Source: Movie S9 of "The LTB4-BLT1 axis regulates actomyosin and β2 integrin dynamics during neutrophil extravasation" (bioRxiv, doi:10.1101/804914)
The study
The authors inject heat-killed E. coli bioparticles into the hind footpad of mice, transfer labelled neutrophils into the blood, and film them in the living, anaesthetised animal by two-photon intravital subcellular microscopy (ISMic). They study the lipid signal LTB4, its receptor BLT1, and how neutrophils behave in and around vessels.

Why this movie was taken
To look for extracellular vesicles (EVs) from neutrophils; the title card names them. Wild-type neutrophils were put into an Alox5-/- mouse, which cannot make LTB4, and filmed about 2 h into inflammation. Green is CellTracker Green CMFDA (a cytoplasmic dye), red is an antibody to the β2 integrin Itgb2 (clone M18/2), so overlap looks yellow; cyan is anti-CD31, marking blood vessels. One panel follows the title card. Each frame is a maximum projection of an image stack; about 11 min in all, clock at lower right. Scale bar 3 µm.

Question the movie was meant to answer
Is labelled material seen apart from whole neutrophils, where is it relative to the vessel, and how does it behave over time?

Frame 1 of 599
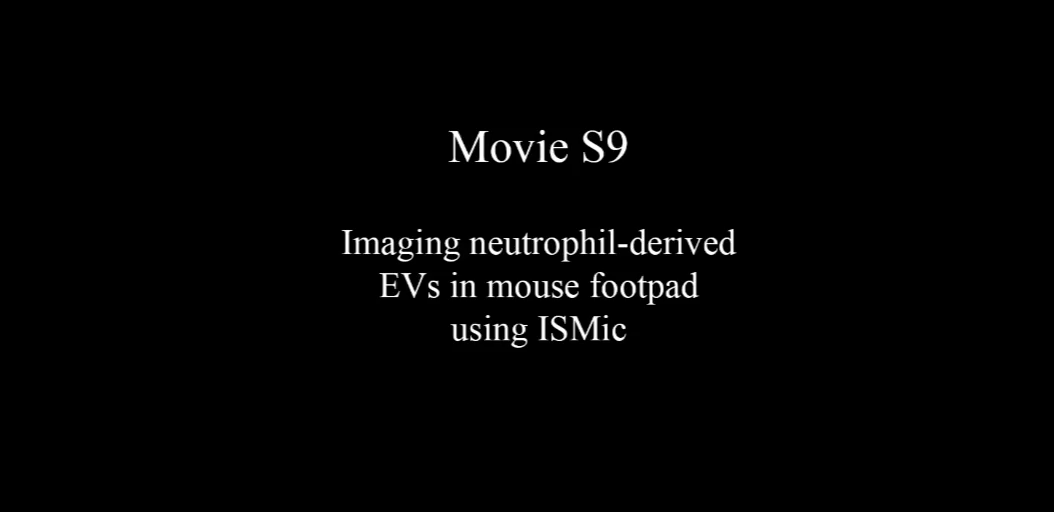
The system is a small blood vessel in an inflamed mouse footpad and the neutrophils recruited to it. Endothelial cells, outlined by CD31, line the vessel. In other work, inflamed endothelium captures rolling neutrophils, β2 integrins (Itgb2 paired with an alpha chain) hold them firmly to ligands such as ICAM-1, and the cells then crawl and cross the wall. Neutrophils reinforce recruitment by releasing LTB4, which neighbours sense through BLT1; neutrophils in culture can package LTB4 and its synthetic enzymes in vesicles.

Here the Alox5-/- host cannot make LTB4, so the transferred wild-type neutrophils are its only cells with a complete pathway for making it. CMFDA, trapped in their cytoplasm, marks donor material, while anti-Itgb2 reports integrin on leukocyte surfaces, possibly including the host's own. A small body carrying both labels away from any cell would therefore fit a donor-derived vesicle, though a thin tether, a trailing tail or a cell fragment could look similar, and neither label reports LTB4 itself.

The tissue should be about 2 h into its response to the E. coli particles, but only the title card is visible, so no cell, vessel or vesicle can yet be assessed. "Neutrophil-derived EVs" is the authors' interpretation, to be tested against the coming frames.

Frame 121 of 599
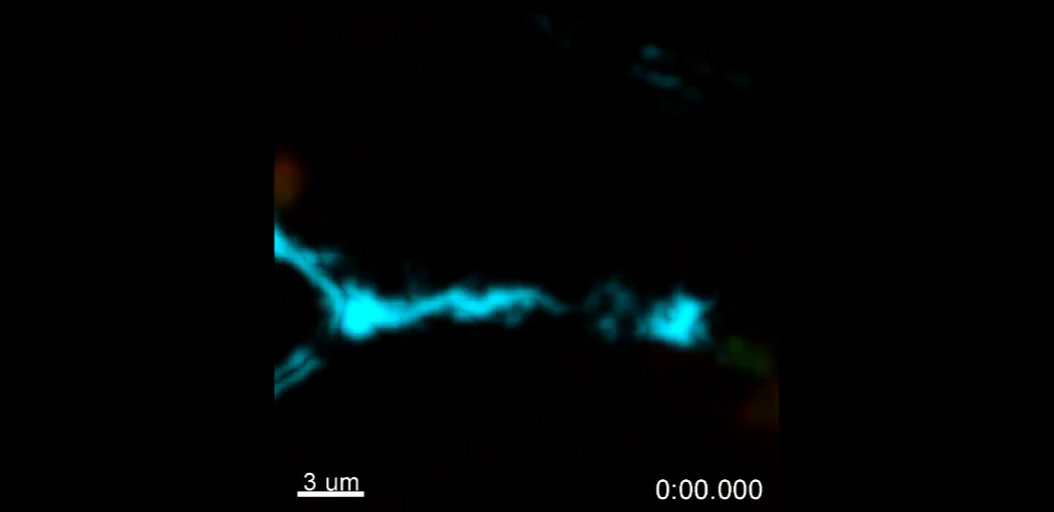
At the start of the recording, the endothelium forms a forked, irregular CD31 band, with fainter CD31 patches about 10 µm away. CD31 concentrates where endothelial cells join, so in a field only about 23 µm wide the band could be a junction where several cells meet, one wall seen edge-on, or a narrow branching capillary. Until that is settled, and because the stack is flattened, the lumen and the tissue side cannot be told apart.

No whole neutrophil is in view. Donor material is probably present as a weak, elongated CMFDA-positive body, 2–3 µm long, just past one end of the band and showing little Itgb2. Dim material carrying Itgb2 and some CMFDA lies at two edges of the field. The elongated body is smaller than an intact neutrophil (typically 7–10 µm), but it could be a protrusion, a tail or part of a cell lying mostly outside the imaged volume. One time point cannot show release or movement.

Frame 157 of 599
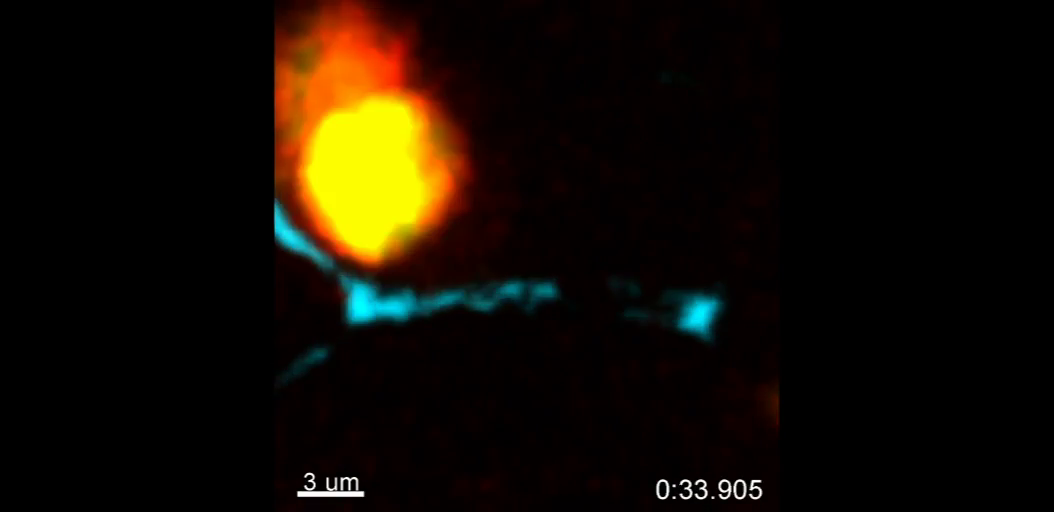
A whole transferred neutrophil has now come up against the vessel. By 34 s, a cell about 7–8 µm across, loaded with CMFDA and rimmed by Itgb2, sits beside one arm of the CD31 fork. A dimmer, Itgb2-richer region behind it could be its rear or a second leukocyte.

The cell was absent 8.5 s earlier, apart from a small Itgb2-positive edge in the same area. Covering most of its own diameter in that time means roughly 1 µm/s, faster than typical neutrophil crawling. Rolling or blood flow probably brought it in, though a shift in imaging depth could also have revealed it, since CD31 weakened too. Contact at one time point does not show integrin-mediated arrest.

At 8 s, a dim, cell-sized body appeared on the other side of the band and was gone by 25 s. The elongated CMFDA-positive body had also gone by 8 s, so it was not a stable deposit. Release of a vesicle has not been seen.

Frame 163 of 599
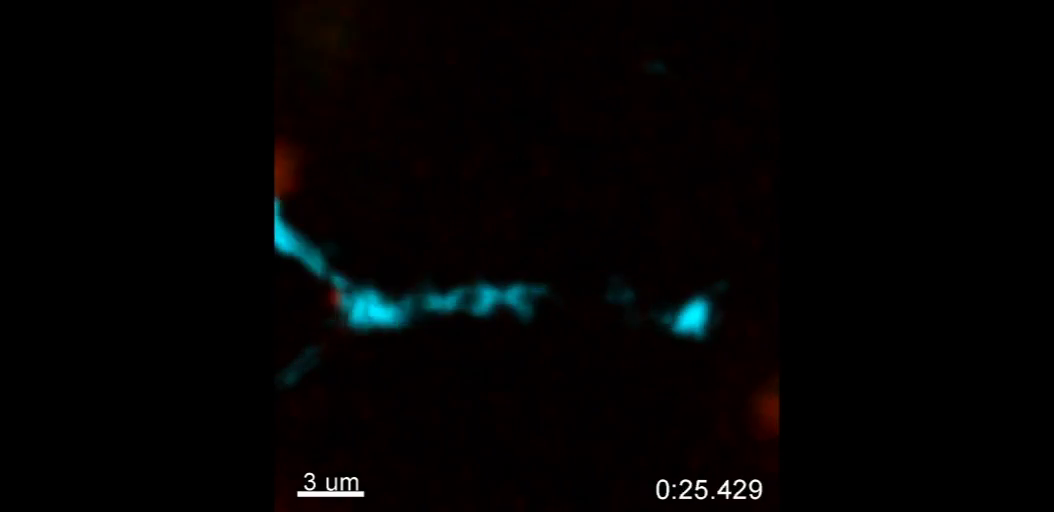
The neutrophil has not left the vessel: the clock has gone back from 34 s to 25 s, so the movie is revisiting the moment before that cell appeared. Its absence therefore tells us nothing about detachment, crossing of the wall or break-up into vesicles.

Returning to 25 s shows how little of the cell was present beforehand. Only a weak Itgb2-positive patch, about 1 by 2 µm, touches the edge of the field beside the CD31 arm. It could be the front of the arriving neutrophil or part of another leukocyte, which keeps both rapid arrival and a depth shift possible.

A submicrometre Itgb2-positive spot also lies against the endothelium in the crook of the fork; it is weaker but still present there at 34 s, so it did not leave as the neutrophil came into view. It has no clear CMFDA, so donor origin is unproven. It could be a vesicle, an adhesive membrane remnant or the tip of a leukocyte mostly out of view, and these two time points cannot separate them.

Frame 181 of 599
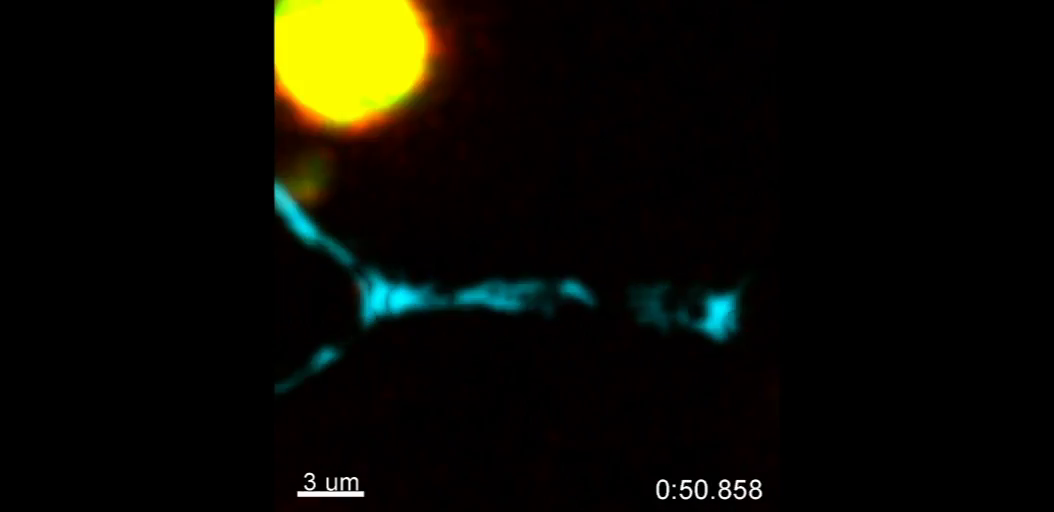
By 51 s, a whole transferred neutrophil lies 3–4 µm from the CD31 arm, with a separate, dim body about 2 µm across in the gap. If this is the cell seen at 34 s, it has not been swept away at its apparent arrival speed, so it may be slowed or held; the jump in time prevents tracking it.

The small body touches or overlies the endothelium and carries both CMFDA and Itgb2, so it probably contains donor material. This is the best vesicle candidate so far, but nothing shows the neutrophil shedding it. An Itgb2-positive patch with some CMFDA was already at nearly this site at 0 and 25 s, cut off by the edge of the field. The vessel has since shifted about 1 µm, enough to bring more of that patch into view. It may therefore be an older fragment, a cell tail, or another leukocyte's tip; a thin, dim tether also remains possible.

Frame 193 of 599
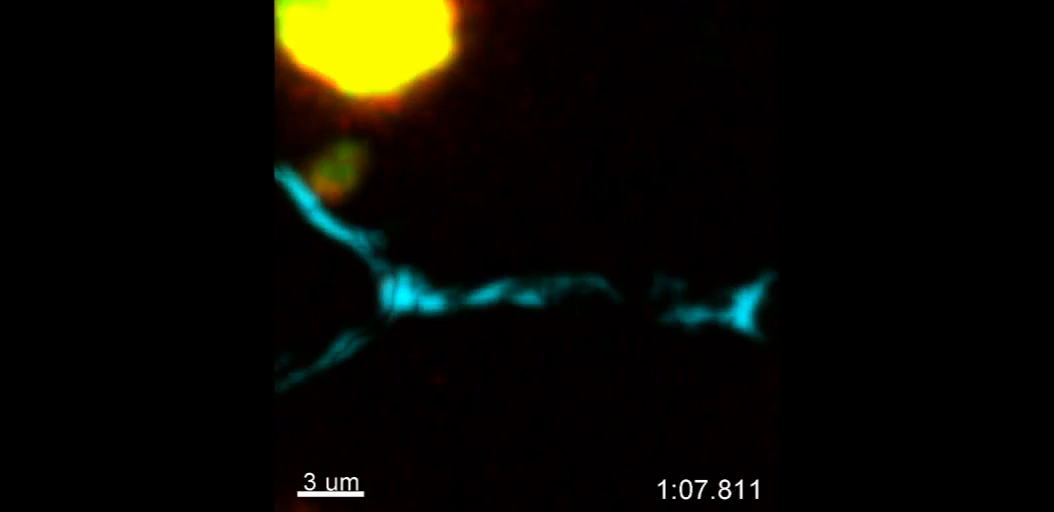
The small double-labelled body stays with the vessel while the neutrophil draws away from both, so the two move independently over these 17 s. The endothelium drifts about 1 µm and the body travels with it. The neutrophil backs off roughly another micrometre, widening its gap to the body from about 1 to 2 µm, at a rate typical of slow crawling. This suggests the body is attached to the vessel wall.

Now fully clear of the field's edge, the body measures about 2 by 3 µm. CMFDA fills its middle and far end, while Itgb2 is strongest at the end against CD31. Integrin-mediated adhesion could explain that polarity, but ligand engagement is not shown.

A leukocyte tip continuing beyond the edge of the field is now unlikely, though one extending above or below the imaged volume remains possible. No tether is resolved, nor is shedding seen, and the body is large for a typical EV, so a cell fragment fits equally well.

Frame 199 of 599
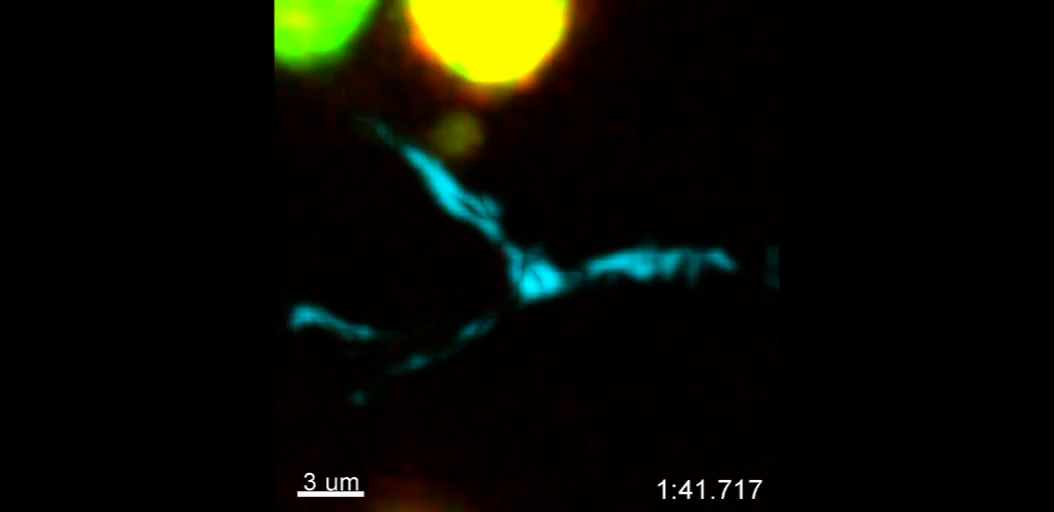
The small double-labelled body persists beside the vessel but has slid along it and probably loosened its contact. Over 34 s the whole tissue drifts about 6 µm, carrying the endothelium, the body and the neutrophil together. Relative to the CD31 fork, though, the body moves about 1.1 µm, mostly outward along the arm, and rounds up to roughly 2.3 µm across. Its Itgb2-rich end no longer overlaps CD31: a narrow gap of about 0.3–0.5 µm has opened, and Itgb2 and CMFDA now overlap more evenly. Rolling along the wall with retraction of an adhesive end could do this, as could rotation or a change in imaging depth; the intervening time points are missing.

This weakens my earlier suggestion of fixed attachment. The neutrophil's retreat has not continued either: its gap to the body is now about 1 µm. Closeness without a visible bridge supports a separate body, but still shows no shedding.

A second donor cell, CMFDA-rich with little Itgb2, is now visible. Drift alone could have exposed it; its weak Itgb2 may mean less surface integrin or poorer antibody access.

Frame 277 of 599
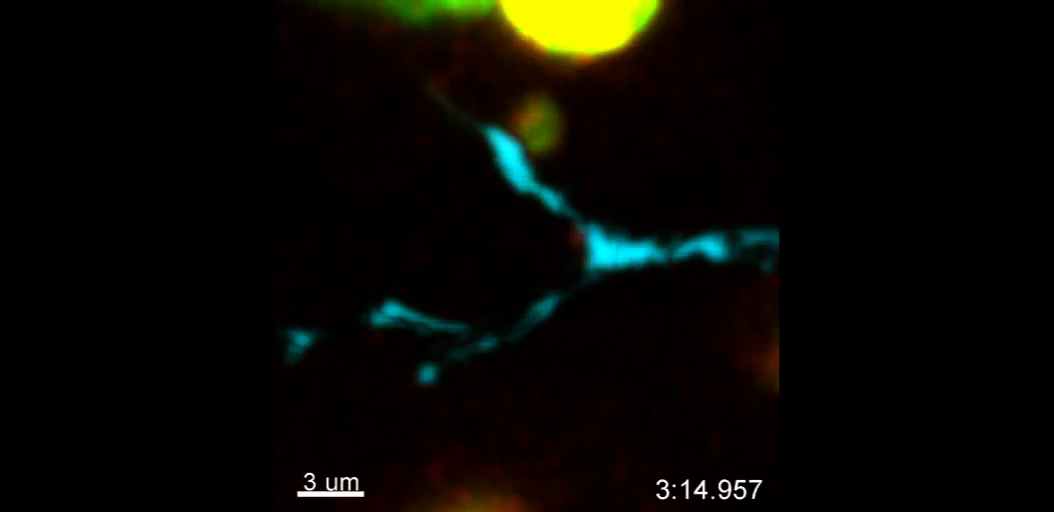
The small double-labelled body keeps to the same stretch of endothelium for another 93 s, but it is not fixed: while the tissue drifts about 3 µm, it slides back roughly 1 µm along the arm toward the fork, undoing its earlier outward shift. At 1:42 a narrow gap separated it from CD31; by 2:33 it lengthens and overlaps the vessel, rounds up by 2:58, then lies against CD31 again as an oval. The loosening I described was therefore not lasting detachment. To-and-fro movement with repeated contact fits weak, dynamic adhesion or physical confinement, though rotation or depth changes could also alter its outline.

CMFDA and Itgb2 shift within it, suggesting a deformable body with cytoplasm and integrin-bearing membrane. The neutrophil's gap varies by roughly 1 µm without a visible bridge, strengthening the case for separation; its origin remains unseen.

The CMFDA-rich donor cell extends toward the tip of the CD31 arm between 2:07 and 2:41, then recedes from view by crawling or depth change. A faint Itgb2 spot strengthens again at the fork, and an Itgb2-rich fragment appears beyond the vessel only at 2:33. Neither has clear donor dye, so host origin remains possible.

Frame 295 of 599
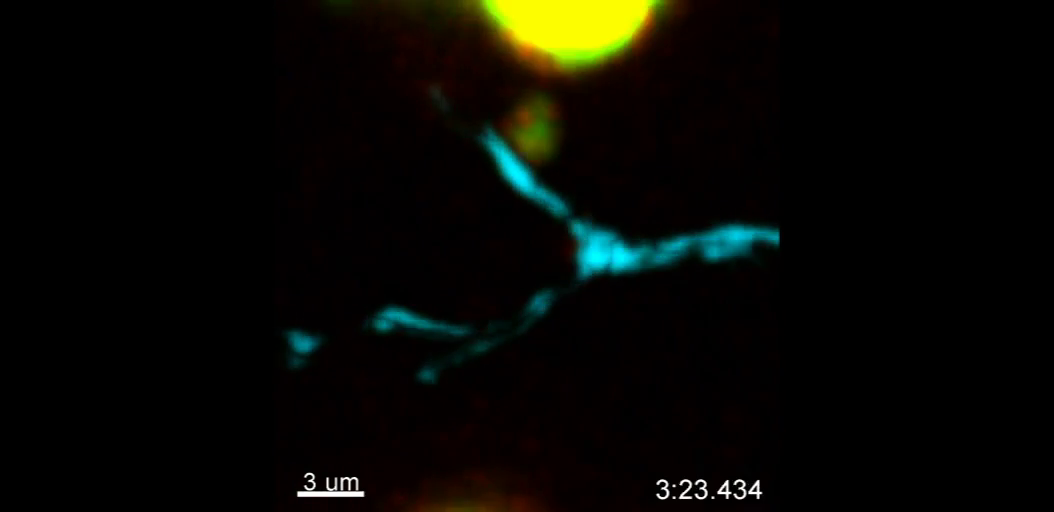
The small double-labelled body keeps its place beside the endothelium while the neutrophil moves independently, the clearest sign yet that the two are separate. The neutrophil comes to about 1.2 µm from the body at 3:23, then draws back to about 3 µm by 3:31, with no visible bridge. That is about 0.2 µm/s, within reach of fast crawling, though a depth change could contribute. The body lengthens along the CD31 arm at 3:23 and is narrower at 3:31, still touching or overlapping it, which fits a soft body weakly held or confined there.

At 3:31, two rounded CMFDA-rich profiles with Itgb2 suddenly appear across the vessel: two donor neutrophils, or lobes of one. The endothelium barely shifts, so sideways drift does not explain them; rapid arrival or a depth change could. They are missing now only because the clock has returned to 3:23, so they have not left. Shedding remains unseen.

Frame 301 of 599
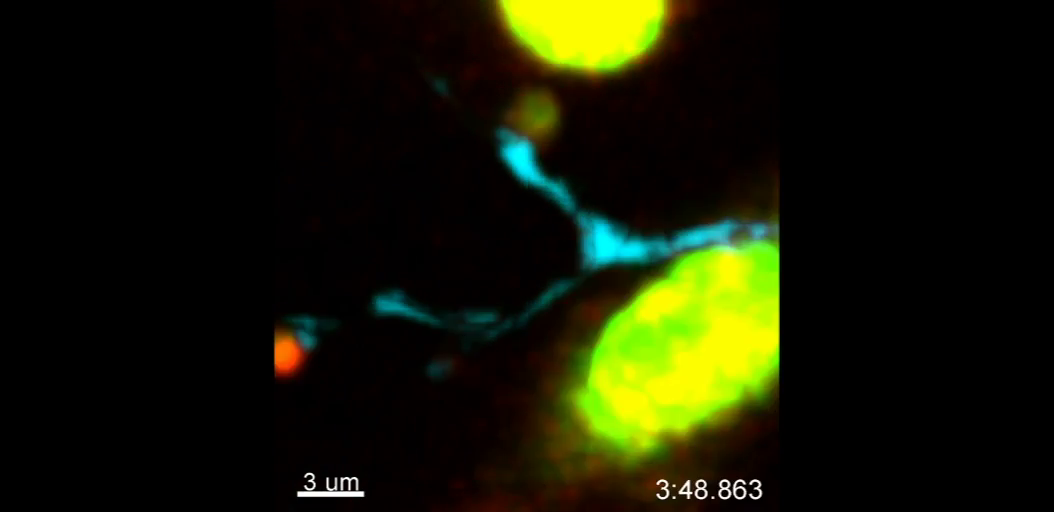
A second large donor neutrophil now lies along the endothelium, across the CD31 arm from the small body. It is at least 10 µm long and about 6 µm wide, with one flank following the arm toward the fork. If it is the material seen as two profiles at 3:31, lobes of one elongating cell become likelier than two neutrophils, and about 17 s near the vessel would fit slowing or adhesion. Neutrophils elsewhere often crawl along junctions and cross at three-cell corners, but crossing is not seen here. Itgb2 overlaps CMFDA patchily, though saturation limits any claim of integrin clustering.

The small body rounds up to roughly 2 µm, still touching the same arm and barely shifting relative to the fork, so the newcomer has not displaced it. The first neutrophil is again within 1 µm, without a visible bridge; its earlier retreat was temporary.

An Itgb2-rich body with some CMFDA appears beside a distant CD31 patch, cut off by the field edge: a second vesicle candidate, or a leukocyte tip.

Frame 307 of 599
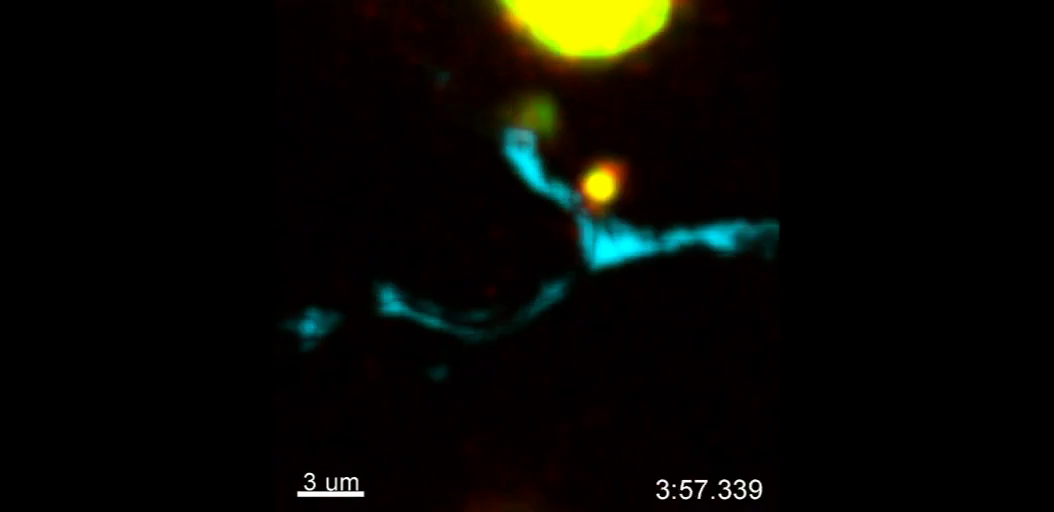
The second donor neutrophil leaves the endothelium within 8.5 s, so firm adhesion, which I raised earlier, now looks unlikely. Clearing the field sideways would take roughly 1 µm/s, fast for crawling; since the CD31 fork barely shifts, detachment into flow or rolling is probable, though a depth change remains possible. Cells have now come and gone twice on this side, so it may be the lumen. The Itgb2-rich body beside the distant CD31 patch has also gone, arguing against a stable deposit.

A new, brightly double-labelled body, with a core about 1.5 µm wide and an Itgb2-rich fringe, now sits at the fork, on the opposite side of CD31 from where that neutrophil lay. It is a strong candidate for a donor-derived vesicle or fragment, but it could be a leukocyte tip rising from another depth. No parent cell is seen shedding it.

The original small body stays at its arm while the first neutrophil retreats about 0.6 µm, again moving separately.

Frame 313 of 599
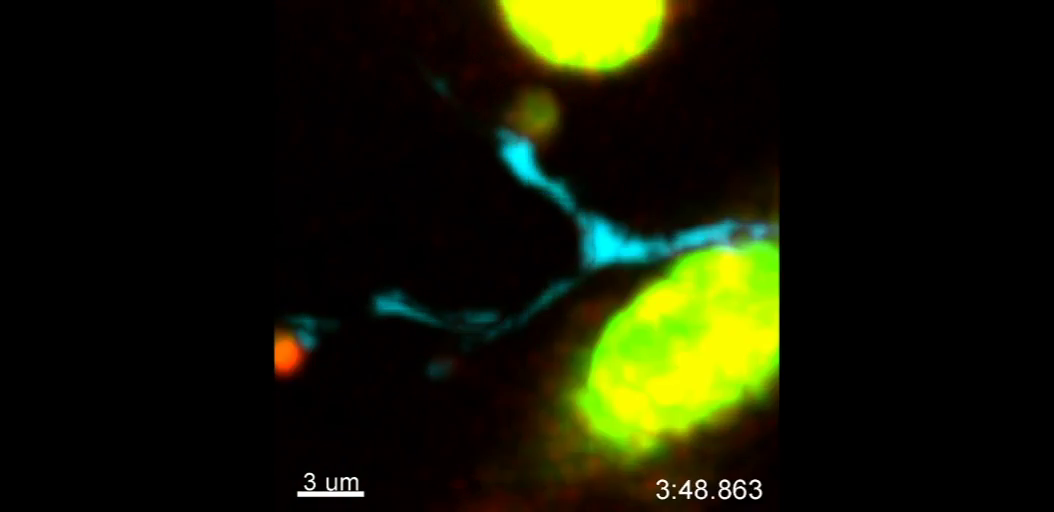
The second donor neutrophil has not returned to the vessel: the clock has gone back from 3:57 to 3:48, so its presence beside the CD31 arm is the state just before it left.

This earlier state sharpens the origin question for the bright double-labelled body at the fork. At 3:48 there is no trace of it there, and the neutrophil, still on the opposite side of CD31, sends no visible process across the endothelium. The body therefore came into view within about 8.5 s, probably by flow, rapid movement or a depth change; shedding by this neutrophil has no direct support. The Itgb2-rich body beside the distant CD31 patch is also an uncertain source: it lies about 16 µm away, requiring nearly 2 µm/s, and carries proportionally less CMFDA.

The first neutrophil and original small body persist at both times, making a large depth shift less likely. The CD31 arm is about 1 µm wide both beside the second neutrophil and after it leaves, so the cell's contact does not visibly deform the junction.

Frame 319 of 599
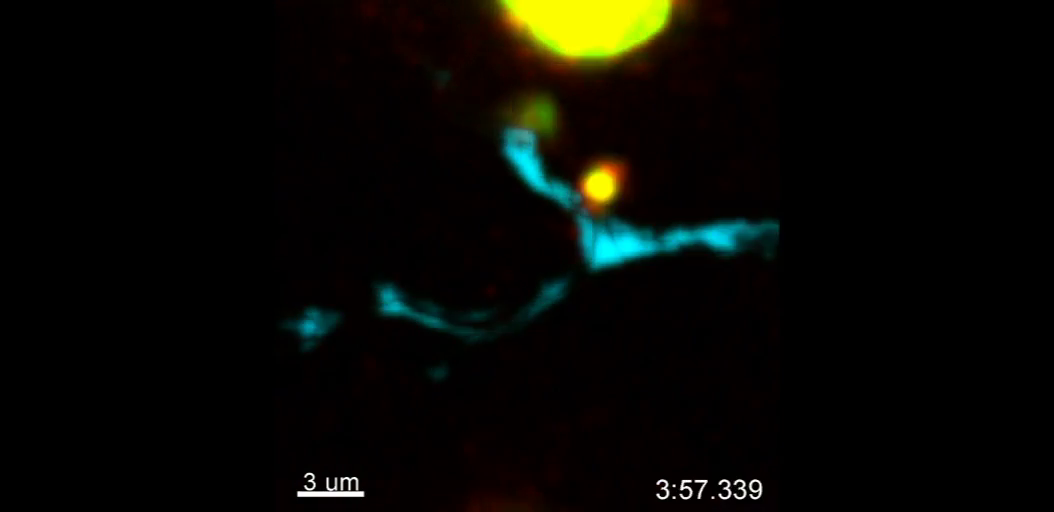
The second donor neutrophil has made one abrupt departure, not two: the clock is back at 3:57, the state already described. Seeing both states again adds that the cell leaves the wall cleanly. No CMFDA- or Itgb2-labelled tail or fragment remains along the CD31 arm it bordered, and the labelled haze around it goes too. This fits a weakly held cell detaching or rolling away, and gives no sign that it deposited vesicles at its contact site, though a modest depth change could also hide it.

The bright body at the fork carries an uneven Itgb2 fringe around a core with both labels, as expected of cytoplasm enclosed by integrin-bearing membrane. Faint Itgb2 also lies directly across the CD31 junction from it. That could be the recurrent spot at the fork or part of something spanning the junction, but no CMFDA-labelled bridge is resolved, so passage through the endothelium is only a guess.

